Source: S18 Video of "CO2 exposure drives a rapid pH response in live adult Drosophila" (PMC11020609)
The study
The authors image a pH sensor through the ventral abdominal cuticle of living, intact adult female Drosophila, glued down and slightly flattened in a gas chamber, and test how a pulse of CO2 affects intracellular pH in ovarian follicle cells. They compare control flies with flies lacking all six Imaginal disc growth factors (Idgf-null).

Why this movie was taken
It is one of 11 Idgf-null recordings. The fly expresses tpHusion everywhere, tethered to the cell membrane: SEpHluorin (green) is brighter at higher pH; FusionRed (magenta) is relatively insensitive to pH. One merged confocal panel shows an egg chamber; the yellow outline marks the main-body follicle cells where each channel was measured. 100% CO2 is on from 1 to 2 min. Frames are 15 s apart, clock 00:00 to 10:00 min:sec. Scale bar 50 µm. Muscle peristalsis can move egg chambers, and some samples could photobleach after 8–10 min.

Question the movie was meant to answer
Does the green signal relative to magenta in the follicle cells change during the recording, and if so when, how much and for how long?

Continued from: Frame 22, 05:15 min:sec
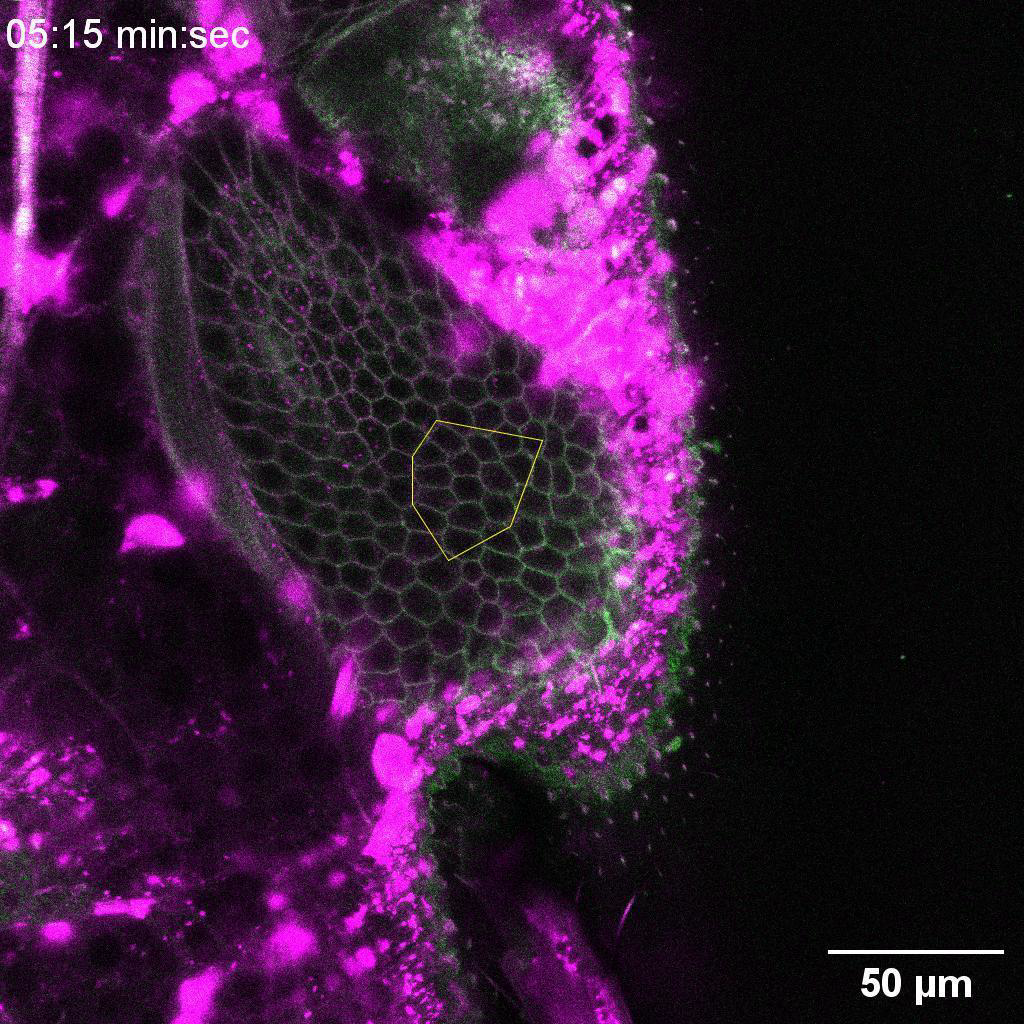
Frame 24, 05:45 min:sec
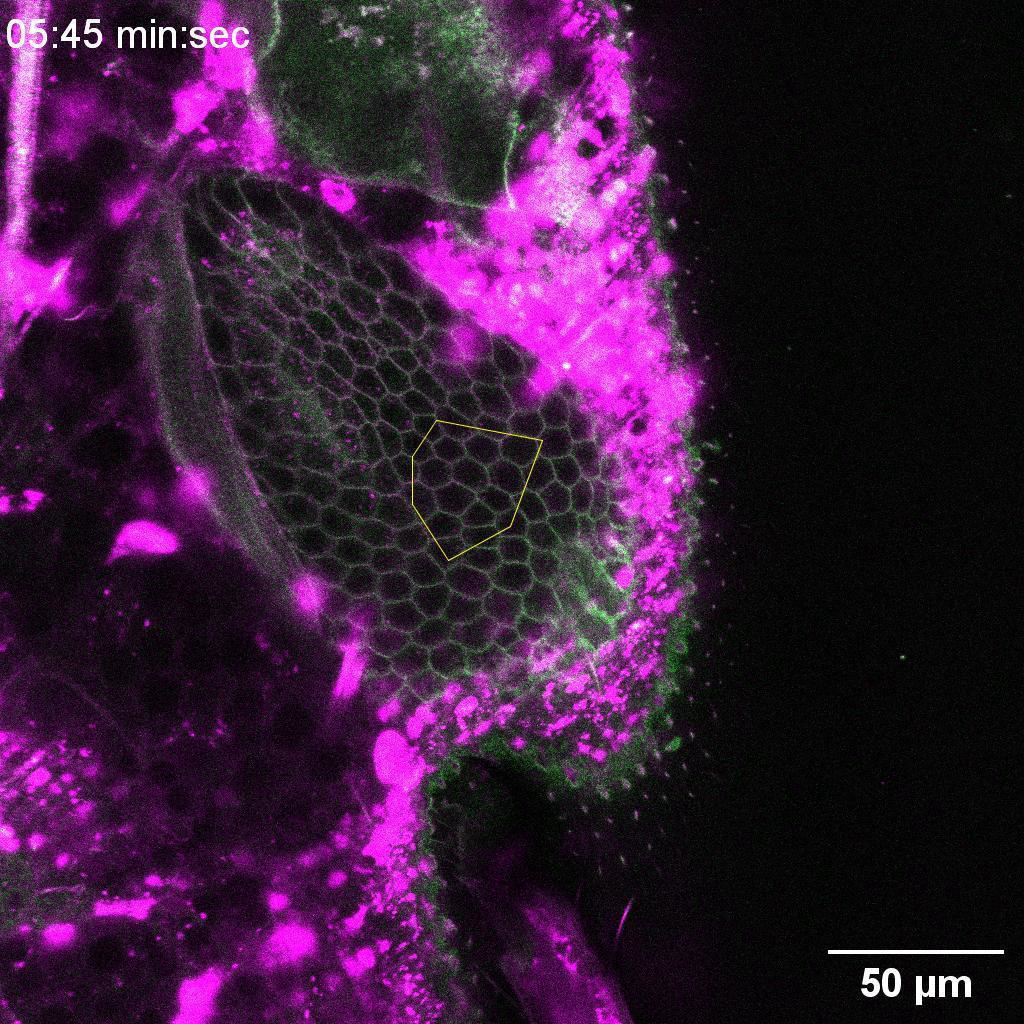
The follicle cells hold their partly recovered pH, with no further gain over these 30 s. The ratio at the outlined main-body cells is about 5% lower at 05:30 and 05:45 than at 05:15, a change small enough to come from the shifting plane. Excess CO2 may be nearly cleared, but the cells are still below their starting ratio, so this could be a pause rather than the end of recovery.

Movement dominates instead. The rounded neighbouring tissue slides down against the near end of this chamber, whose cells shift. Its large, smooth-edged profile, with membrane-bound SEpHluorin signal and granules inside, is probably a nurse cell of an adjacent egg chamber. Peristalsis is the probable driver. The outline therefore samples different follicle cells again, yet their ratio stays similar, so the reading does not depend on a few cells.

SEpHluorin-rich streaks appear beside the body wall, more likely membranes or muscle sheath cut obliquely than a local pH rise. FusionRed-only puncta are still present. The mosaic stays continuous.

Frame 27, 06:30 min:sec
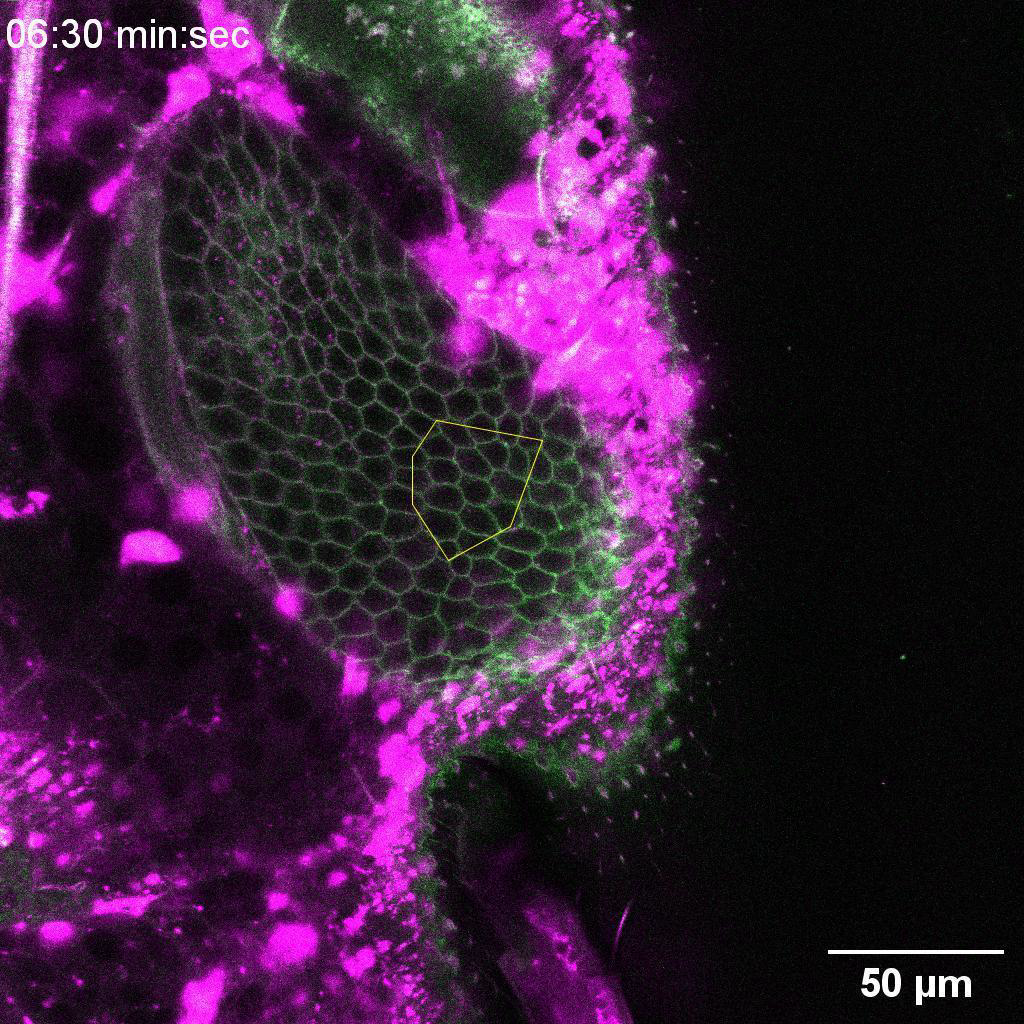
The follicle cells regain the rest of their lost SEpHluorin signal. The ratio in the outlined main-body cells rises slightly by 06:00, matches its starting value at 06:15 and is about a tenth above it at 06:30, a gain seen across most of the sheet. More than four minutes after the gas went off, residual CO2 is probably still leaving while transporters export acid; the pause at 05:45 was not the end.

This gain coincides with movement, however. The neighbouring rounded tissue, probably a nurse cell, retreats from the chamber, and the chamber slides back away from the body wall by roughly 6–10 µm, exposing more cells at its far end. Peristalsis probably drives this. FusionRed in the outline stays constant while SEpHluorin climbs by about a quarter, so simple focus is not the cause, but less overlying tissue or a shallower plane could favour SEpHluorin's shorter-wavelength light. The size of the step, and the preceding pause, may therefore be partly optical. SEpHluorin remains strongest near the body wall, as it was before the pulse.

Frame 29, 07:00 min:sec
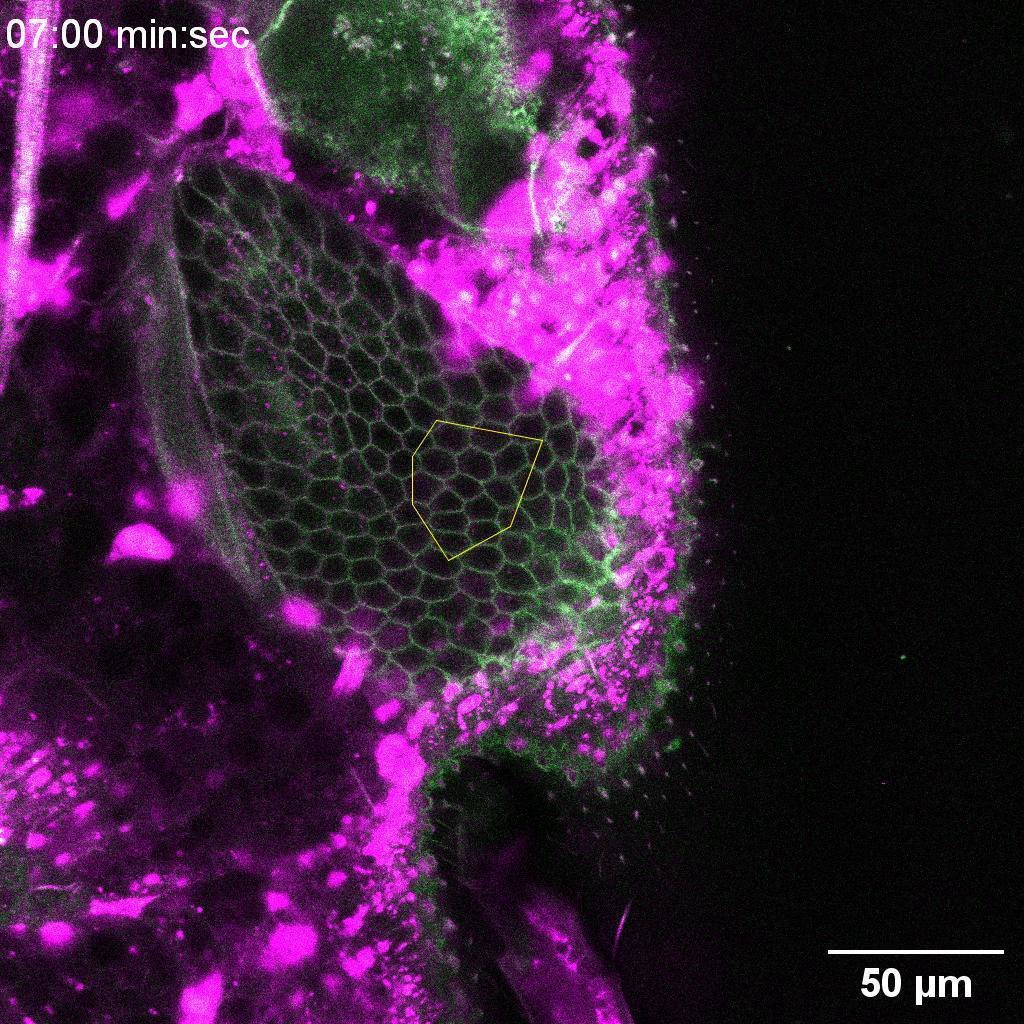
The follicle cells are back near their starting ratio, but the reading now moves with the chamber. SEpHluorin relative to FusionRed in the outlined main-body cells stays high at 06:45, then drops by about a tenth at 07:00, to roughly the pre-CO2 level. SEpHluorin falls while FusionRed hardly changes. A brief re-acidification cannot be excluded, but with no gas on and the dip absent farther along the sheet, a changed set of cells, depth or covering tissue is likelier. At least part of the 06:30 step was therefore probably optical, and changes of about 10% should not be read as pH.

The far end of the chamber moves inward by about 15 µm while the end near the body wall stays nearly in place, so the chamber is being pushed, tilted or slightly compressed, probably by muscle contraction. The outline again samples different cells. The mosaic bends without visible gaps. The neighbouring rounded tissue shows SEpHluorin over a wider area, but because it moves too, this could be a new plane rather than rising pH.

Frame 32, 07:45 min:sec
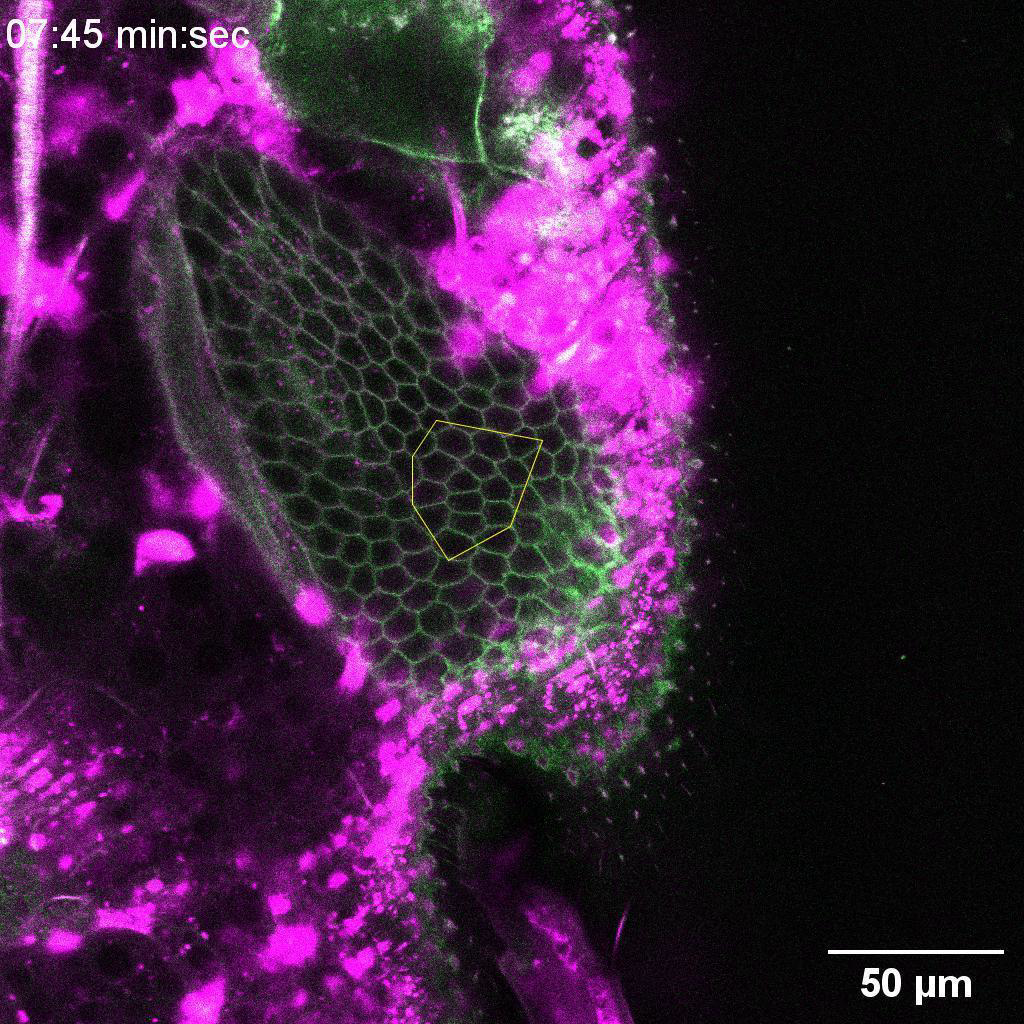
The follicle cells are at or near a plateau around their starting ratio. SEpHluorin relative to FusionRed in the outlined main-body cells is level at 07:15, about a tenth higher at 07:30 and little changed at 07:45; steps of this size have accompanied movement. Nearly six minutes after the gas went off, CO2 washout and acid export have probably left little acid to clear. Cells in mid-chamber and toward the far end now carry SEpHluorin along most borders, though still less than those by the body wall, as before the pulse.

From 07:15, cells at the far tip again show the elongated outlines they had at 00:00, with no visible gaps. Their shorter profiles in between went with a displaced or tilted chamber. The neighbouring rounded tissue loses its granular SEpHluorin signal by 07:45, revealing sharp membranes that meet at a junction around a large, weakly labelled interior. That supports a changed plane rather than a pH change there, and fits nurse cells of an adjacent egg chamber. FusionRed-only puncta persist, in smaller numbers.

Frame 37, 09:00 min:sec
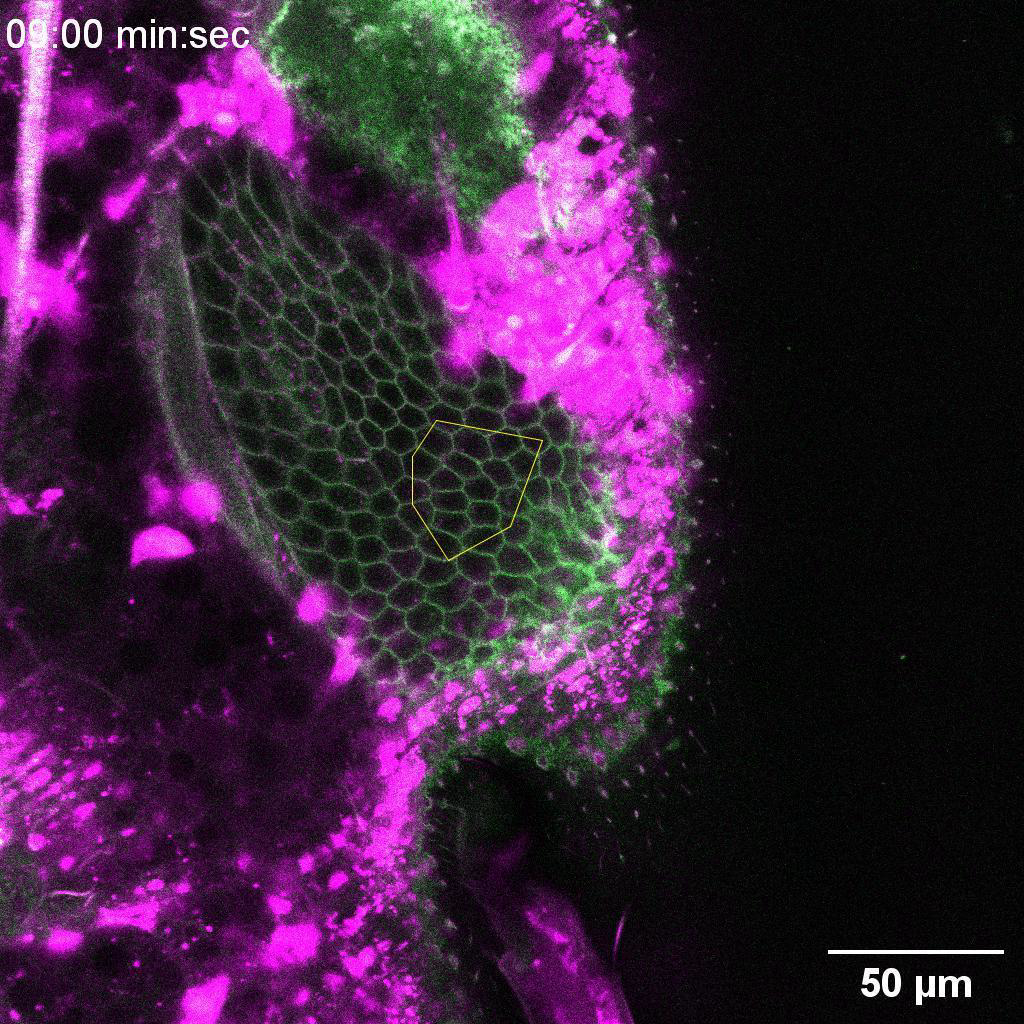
The follicle cells hold their recovered pH, as expected once CO2 washout and acid export have nearly balanced the load. From 08:00 to 08:45 SEpHluorin relative to FusionRed in the outlined main-body cells stays within a few percent, slightly above its starting value, and it edges up again at 09:00, seven minutes after the gas went off. There is no second acidification. FusionRed in the outline is not falling over this minute, so bleaching does not explain the late rise, but it is within the range that movement has produced.

Rhythmic muscle contraction probably keeps shifting the organs. The neighbouring rounded tissue, probably nurse cells, swings between a granular SEpHluorin-rich surface (08:00, 08:30, 09:00) and a deeper view with sharp membranes (clearest at 08:45). Its earlier SEpHluorin gains, at 05:15 and 06:30, are therefore weak evidence for body-wide recovery. The follicle ratio does not swing with it, which strengthens the plateau reading.

The far-tip cells keep the elongated outlines they had before the pulse, so this is their usual form here rather than a response to CO2. The mosaic remains continuous.

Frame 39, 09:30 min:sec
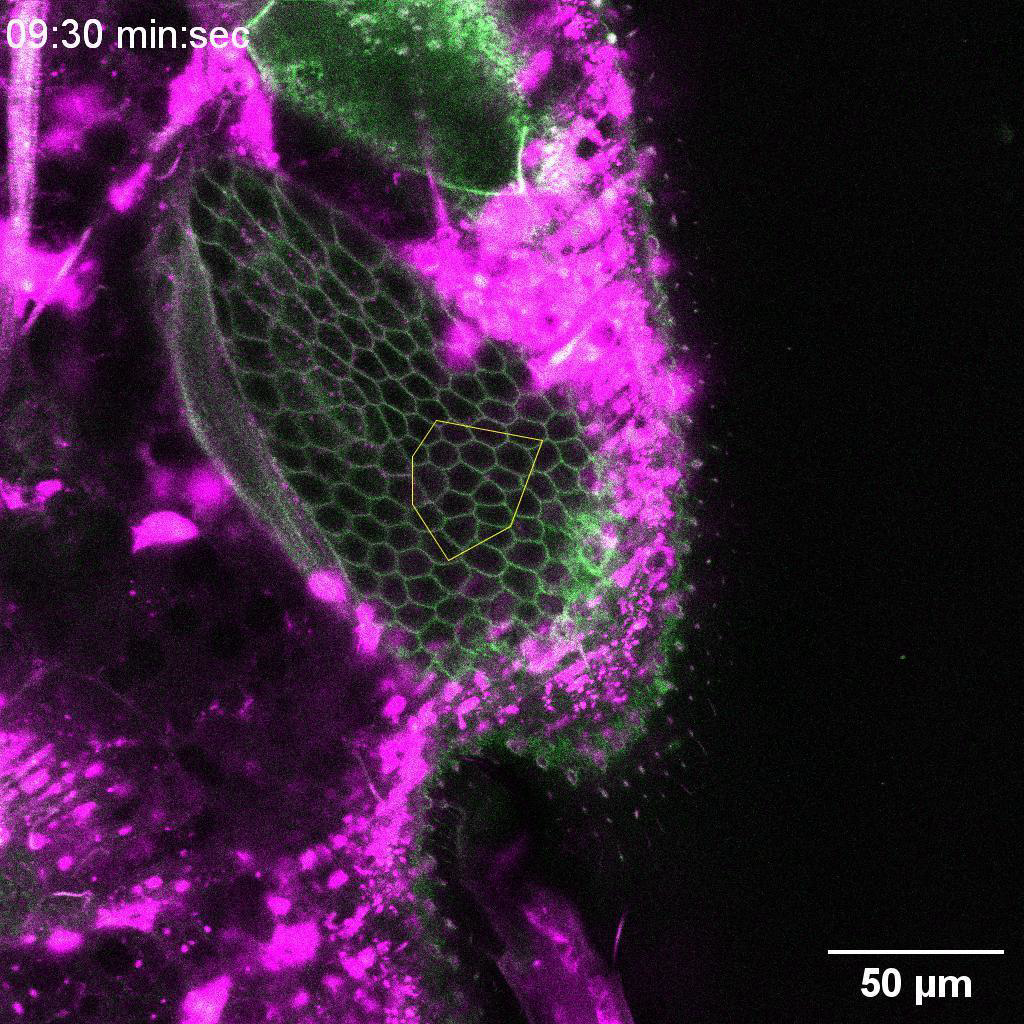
The follicle cells keep the pH they have regained, seven and a half minutes after the gas went off. The ratio of SEpHluorin to FusionRed in the outlined main-body cells peaks at 09:15, then drops by about a tenth at 09:30, still at or slightly above its starting value. This fits acid production and removal being back in balance; the drop comes as the chamber moves and is more likely a change of cells and plane than renewed acidification.

Movement is largest after 09:15: the far side of the egg chamber shifts by several micrometres toward the body wall, while the body wall itself stays put. Muscle contraction probably pushes and tilts the chamber. Different cells enter the outline, and the SEpHluorin-rich streaks by the wall shrink, supporting the view that they depend on the plane of section.

The cells at the very tip now look shorter, although those just below remain elongated, so tilt or deformation affects their apparent shape. The mosaic shows no visible gaps.

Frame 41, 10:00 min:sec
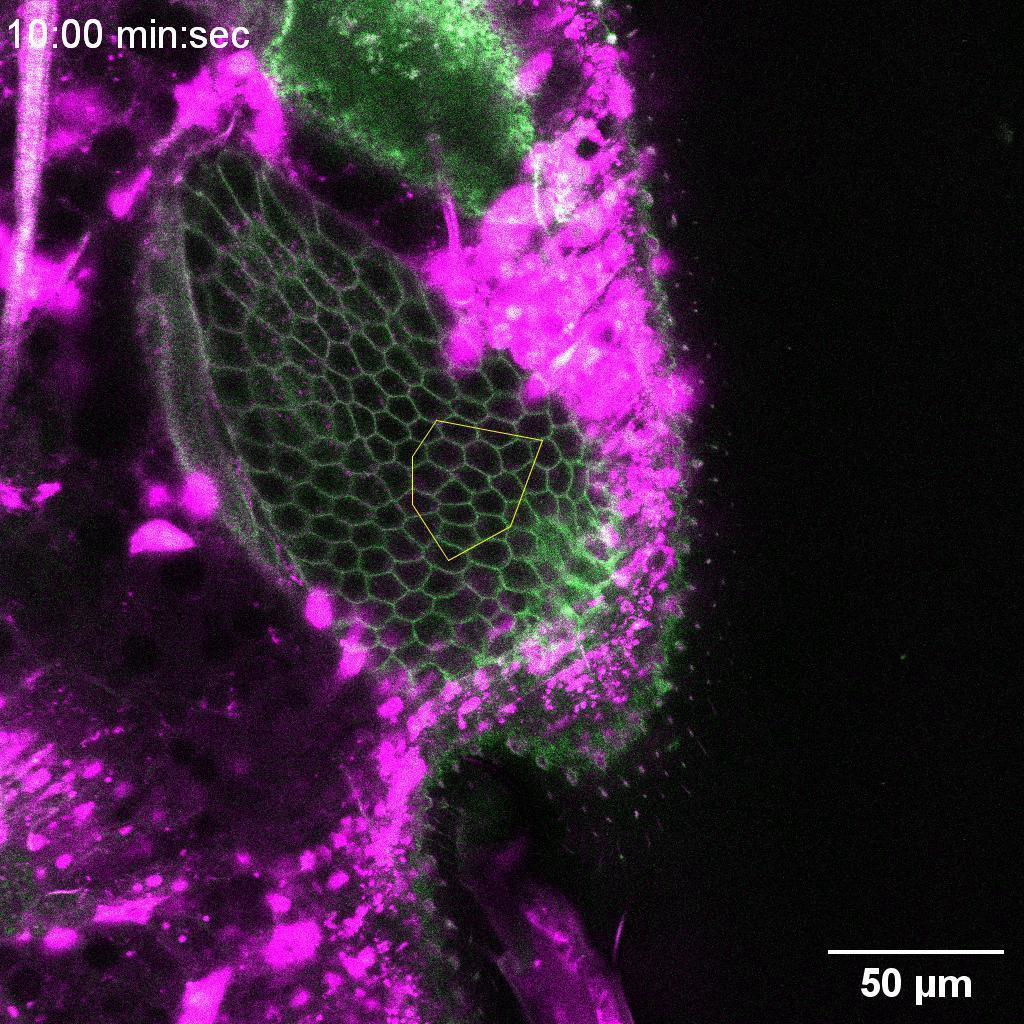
The follicle cells end the recording at their recovered pH, eight minutes after the gas went off. The outlined main-body cells keep a similar mix of SEpHluorin and FusionRed at 09:30, 09:45 and 10:00, about a tenth above the starting ratio. In this Idgf-null fly, the CO2 acid load therefore came on within about 30 s, bottomed out from 01:30 to about 02:15, was half reversed by 03:30 and reached a plateau near baseline from about 06:15. Acid removal, by CO2 washout and probably transporters, works without the Idgfs. Whether it is slower or less complete than normal needs comparison with controls.

The far side of the egg chamber swings back roughly 6–10 µm from the body wall, probably by peristalsis. The tip cells look long again and the SEpHluorin-rich streaks by the wall return, so both vary with the chamber's position and neither supports a lasting change. Borders near the wall remain richer in SEpHluorin than those at the far end, as they were at 00:00. The epithelium stays continuous.

